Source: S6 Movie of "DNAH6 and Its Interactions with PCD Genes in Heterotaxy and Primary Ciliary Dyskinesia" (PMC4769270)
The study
The authors look at dynein and other cilia genes in patients with heterotaxy (abnormal left-right organ placement) and primary ciliary dyskinesia (airway disease of motile cilia). They test gene function by knockdown in zebrafish embryos and in cultured human and mouse airway epithelium.

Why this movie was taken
It is part of a test combining a mutation in one dynein gene with knockdown of another. Tracheal epithelium from mice was grown as a monolayer, transfected with Dnah6 siRNA, then moved to suspension culture, where cells regrow cilia over about 7 days. Top panel: wild type (Dnahc5 +/+); bottom panel: heterozygous Dnah5 mutant (Dnahc5 +/-). Both received 30 nM Dnah6 siRNA (Dnahc5 and Dnahc6 are other names for Dnah5 and Dnah6). The greyscale images have no colour marker; the tissue edge is seen side-on. Captured at 200 frames per s and played at 30 (15% of real speed); no clock is printed. Scale bar 10 µm.

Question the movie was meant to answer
What are the amount and motion of cilia on the epithelial surface in each genotype after the same Dnah6 siRNA treatment?

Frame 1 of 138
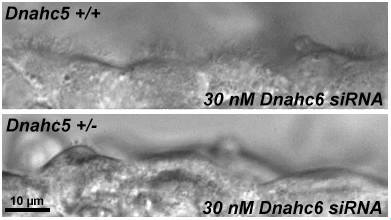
Airway multiciliated cells carry hundreds of motile cilia on their apical face, each built on a basal body around a 9+2 axoneme. Dynein arms slide neighbouring doublet microtubules and so bend the cilium. From other work, DNAH5 is an outer-arm heavy chain that supplies much of the power and beat frequency, while DNAH6 is thought to be an inner-arm heavy chain, a class that shapes the bend. One good Dnah5 copy is normally enough, so the experiment asks whether halving Dnah5 becomes harmful once Dnah6 is also reduced, during the days when these cells must rebuild their cilia.

The two epithelia already differ. The wild-type cells have regrown cilia despite the siRNA: fringes roughly 3–5 µm tall stand on several stretches of the apical surface, with smoother gaps that may be non-ciliated cells. The heterozygous cells present a nearly bare, smooth apical border, with only a few short projections, about 1–2 µm, on one domed cell. These could be stunted cilia or other apical protrusions. The loss suggests failed ciliogenesis or cilium maintenance rather than only weak beating, although patchy differentiation or the choice of field could contribute. One frame cannot show whether any cilium beats.

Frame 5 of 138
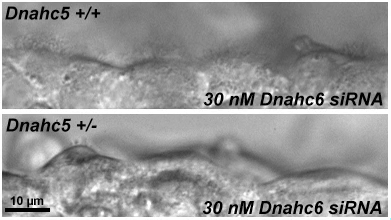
The wild-type cilia are moving, so the axonemes regrown under Dnah6 siRNA still have working dynein motors. The four frame steps cover about 20 ms of real time. In that time the cilia of the tuft at the far left change from slanted strands to a lower, curled and speckled arrangement, and the fringe at the far right also changes its outline. Motion is not limited to these two groups: the fine cilia on both sides of the dip and those covering the broad granular cell before the far-right fringe shift as well, though less conspicuously. The cell bodies and apical border stay in place, so the cilia are bending and the tissue is not drifting. Wild-type mouse trachea beats at about 20 Hz in other work (PMC12566158), and cultured cilia may be slower. At 10–20 Hz, 20 ms is only a fifth to two-fifths of a beat, too little to judge frequency, stroke shape or coordination.

The heterozygous surface stays bare, and the short projections on the domed cell show no clear displacement. They could be immotile stubs or non-ciliary protrusions, but a slow beat could be missed in so short an interval.

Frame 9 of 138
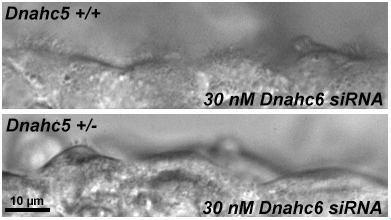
The wild-type axonemes keep bending over the next 20 ms, so the motion is sustained and occurs on more than one cell. In the far-left tuft, the cilia nearest the dip have just turned and their tips now shift step by step toward the dip, separating into more distinct, slanted strands. In the far-right fringe, the cilia are already upright at the start and swing into a parallel slant, with no clear change in height. The cell bodies below stay still, which supports dynein-driven bending rather than drift or flow. The two groups are probably at different points of their cycles, but about 40 ms in total does not yet give a clear full beat, so frequency and the identity of the power stroke remain open. Cilia that persist and move suggest that two Dnah5 copies can tolerate this Dnah6 siRNA dose, although the knockdown level is not visible here.

The heterozygous surface remains bare and its short projections hold their position, making a normal beat there less likely.

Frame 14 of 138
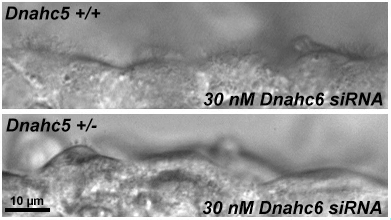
The wild-type multiciliated cells keep cycling their axonemes, with each group at its own phase. In the far-left tuft, the strands nearest the dip lean furthest toward it early in this 25 ms interval. They then swing back and lose their distinct outline, looking finer and fainter, which marks the reversal into the other half of the stroke; cilia bending out of focus may add to the fading. Just beyond the dip, a faint fringe becomes a taller, darker tuft with an arched top, so its cilia are in a very different part of their stroke. The carpet on the broad granular cell also keeps shifting, and the far-right fringe changes its slant. These groups do not change in step, but any metachronal coordination is still unproven.

The heterozygous cells' short projections stay fixed. About 65 ms have now passed, around one normal beat, so ordinary beating there is unlikely, although rare or very slow movement is not excluded.

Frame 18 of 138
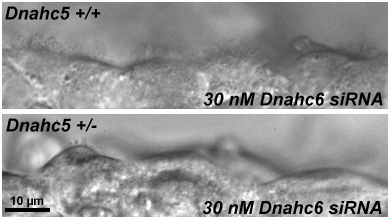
The wild-type axonemes have entered another part of their cycle. In the far-left tuft, the faint, fine strands of the last frame gather over 20 ms into darker, curled and speckled cilia, much like the arrangement at frame 5. If this is the same phase returning, the cycle lasts roughly 65 ms, or about 15 Hz, but one apparent recurrence in a two-dimensional side view is only a rough guide. It favours the earlier idea that the strands faded because they were bending through a reversal or out of focus, not because cilia were lost.

The tuft beyond the dip loses its dark arch and becomes paler and more upright. The far-right fringe opens from a dense row into sparser strands with displaced tips, so these cells are still beating, each group with its own timing.

The heterozygous cells' stubs remain fixed after about 85 ms, around one full normal beat. Normal-frequency beating there is now very unlikely, and the lack of full-length cilia remains the larger defect.

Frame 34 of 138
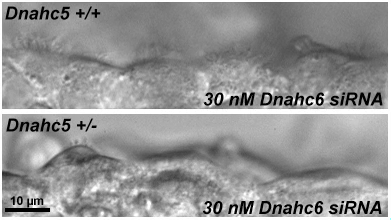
The wild-type multiciliated cells keep up a steady, repeating beat, which suggests that their dynein motors and the switching between the two halves of the stroke still work under Dnah6 siRNA. Over these 80 ms, the dip-side edge of the far-left tuft passes from curled, speckled cilia to distinct strands leaning toward the dip, fades, becomes speckled again, then begins to lean once more. Its matching phases are again about 65 ms apart, or 15 Hz. The rest of the same tuft takes longer, about 80–85 ms for one cycle (near 12 Hz), so cilia only a few micrometres apart do not share one clock. Finer cilia on the slope into the dip also shift, so that stretch is not wholly bare. The amount of cilia and the cell outlines do not change.

The heterozygous border stays bare and its stubs stay fixed for about 165 ms in total, more than two beats of the fastest wild-type cilia. Stunted or absent cilia fit this better than a slowed beat, but one field cannot separate failed assembly from later loss or poor differentiation.

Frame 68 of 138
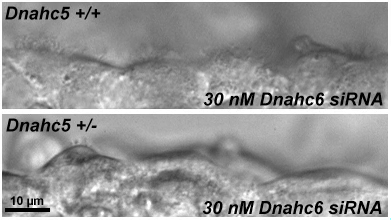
The wild-type cells have kept their axonemes beating for between two and three more cycles at the dip-side edge of the far-left tuft, with no sign of slowing there, so under this siRNA dose their remaining dynein sustains a regular beat. These cilia lean toward the dip, fade, become curled and speckled, then lean again, turning toward the dip every 65 ms (about 15 Hz). Their tips take similar times to swing toward and away from the dip, so this side view does not separate a fast power stroke from a slow recovery. The outermost cilia of the same tuft are slower and less regular, with one cycle here stretching to about 130 ms. The cilia beyond the dip, on the granular cell and at the far right also still cycle, while ciliary cover and cell outlines are unchanged.

The heterozygous stubs have stayed fixed for about 335 ms, about five beats of the fastest wild-type cilia and almost three of the slowest, and the border remains bare. Even a beat slowed several-fold should have shown some displacement, so these are probably immotile stunted cilia or non-ciliary protrusions.

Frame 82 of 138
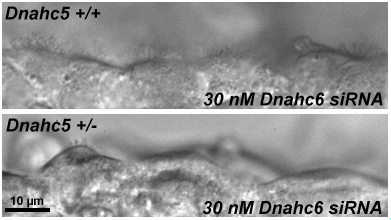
The wild-type multiciliated cells go on beating with no loss of rhythm or ciliary cover. In the 70 ms since the last note, about one beat, the dip-side cilia of the far-left tuft go from a curled, speckled arrangement to strands that lie low toward the dip, then back to the speckled and slanted arrangements. Matching phases come about 65 ms apart, near 15 Hz, in line with the earlier measurement. The cilia beyond the dip, on the granular cell and at the far right also keep changing their bend, so dynein activity is retained across several cells.

The heterozygous cells are unchanged: the border is bare and the stubs have been fixed for about 405 ms. Airway cilia that lack outer arms through DNAH5 loss are immotile in other work (PMC13256310). In this study's companion movie, epithelium lacking another outer-arm subunit, Dnai1, carries a clear but motionless fringe. A purely motor defect should therefore leave a visible, still fringe. Its absence points more to failed cilium growth or maintenance, though poor differentiation in this field remains possible.

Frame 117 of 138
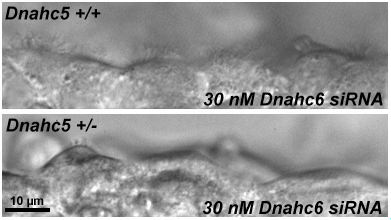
The wild-type multiciliated cells are still beating after another 175 ms, with no loss of ciliary cover, so their regrown axonemes sustain repeated dynein-driven bending. The dip-side edge of the far-left tuft leans toward the dip, loses that lean, passes through the curled, speckled arrangement and leans again, turning toward the dip every 65 ms, so it holds close to 15 Hz. The swings toward and away from the dip last about equally long, roughly 30–35 ms each, so neither direction can be named the power stroke from this view. The outermost cilia of the same tuft turn only about every 90–95 ms, near 11 Hz. Neighbouring cilia therefore drift in and out of phase, which would make their flow less coordinated than that of a single metachronal wave.

The heterozygous border remains bare and its stubs have been still for about 580 ms. This fits a combined effect of reduced Dnah5 and Dnah6 on cilium formation or maintenance, but without heterozygous cells given control siRNA, the movie alone cannot separate that from an effect of the mutation itself.

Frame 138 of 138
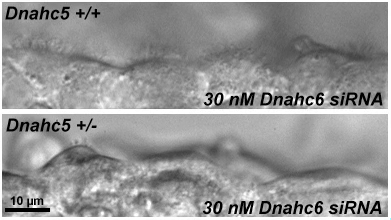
The wild-type multiciliated cells finish the movie still beating, with the same ciliary cover as at the start. Over these last 105 ms, the dip-side edge of the far-left tuft goes from leaning strands to a curled, speckled form, spreads toward the dip again, fades, and returns to the speckled form about 65 ms after its last appearance, still near 15 Hz. In the far-right fringe, crowded cilia lean away and separate into distinct, nearly upright strands, so bending also continues there.

The heterozygous cells stay bare, and their stubs have been fixed for about 685 ms, some 6–10 wild-type beats depending on the group. The genotypes therefore differ in the amount of cilia as well as in motion. Probably, with one functional Dnah5 copy, cells with reduced Dnah6 cannot build or keep normal cilia, a digenic interaction. In other work, DNAH6 still reaches the axoneme when DNAH5 is defective (PMC11274998), so one arm need not depend on the other for placement. How dynein shortage would limit cilium growth is not shown. Control-siRNA heterozygotes, a measured knockdown in both genotypes and more fields are needed to exclude a mutation-only effect, a stronger knockdown or poor differentiation.

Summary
Motile airway cilia bend when dynein arms slide neighbouring axonemal doublets. DNAH5 is an outer-arm heavy chain, and DNAH6 belongs to an inner arm (PMC11274998). Under the same Dnah6 siRNA, the wild-type epithelium had patchy cilia about 3–5 µm tall that beat throughout the 685 ms movie. Motion was visible within 20 ms in the far-left tuft, on both sides of the dip, on the broad granular cell and in the far-right fringe, while the cell bodies stayed still. The groups did not share one rate. The dip-side edge of the far-left tuft turned every 65 ms (about 15 Hz) from start to finish, the rest of that tuft ran at about 10–12 Hz, the cilia near the dip and on the granular cell at about 12 Hz, and the far-right fringe at roughly 8 Hz, the least certain value. Ciliary cover did not change. The heterozygous epithelium stayed almost bare, with a few 1–2 µm projections on one domed cell that did not move detectably, to well under 0.1 µm. The difference in cilia was already present at frame 1, so the movie records the outcome of regrowth and not how cilia failed to form or were lost.

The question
Wild-type cells kept patchy but clearly motile cilia, beating at roughly 8–15 Hz depending on the group. Heterozygous cells had almost no cilia, only a few short, still projections of uncertain identity. For these two fields the movie answers clearly: frame 1 shows the amount, frames 1, 9, 34, 82 and 138 show changing wild-type cilia beside unchanged projections, and the kymograph shows the 15 Hz rhythm of one tuft edge. As a test of genotype it answers only partly. Each genotype has one field, and neither knockdown level nor control-siRNA heterozygotes are shown. In the companion movie (S5), untreated cells heterozygous for another outer-arm gene, Dnai1, carry beating cilia, so losing one copy of an outer-arm gene need not remove cilia. However, wild-type cells given 50 nM Dnah6 siRNA there are also nearly bare and still. A combined Dnah5–Dnah6 effect on cilium growth or maintenance is therefore probable, but a stronger Dnah6 knockdown in the heterozygous culture, a mutation-only effect or poor differentiation remains possible.

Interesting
1. The heterozygous cells lack a fringe instead of carrying a still one, whereas Dnai1-null cells in the companion movie keep a visible, motionless fringe. This suggests a defect in cilium assembly or stability, beyond weak motility. Confidence is moderate; smooth, domed cells could instead be secretory. Staining for FOXJ1, basal bodies, acetylated tubulin and a club-cell marker would separate these, with time points across the 7 days to distinguish failed growth from loss.

2. The short projections on the domed heterozygous cell stayed fixed for about 6–10 wild-type beats. They could be stunted cilia with too few dynein arms, or microvilli-like protrusions. Confidence in their stillness is high, in their identity low. Electron microscopy or axonemal and actin staining would decide.

3. Wild-type cilia within one tuft beat at about 10, 12 and 15 Hz, so neighbours drift out of phase although each runs fairly steadily. This could reflect mild Dnah6 loss that differs between cells, incomplete coordination in regrown cultures, or overlapping cells at one edge. Confidence in the different rates is high, in their cause low, because untreated cells in the companion movie also varied in rate. Top-down imaging of control- and Dnah6-siRNA cells, with rate and waveform mapped cell by cell, would test this.

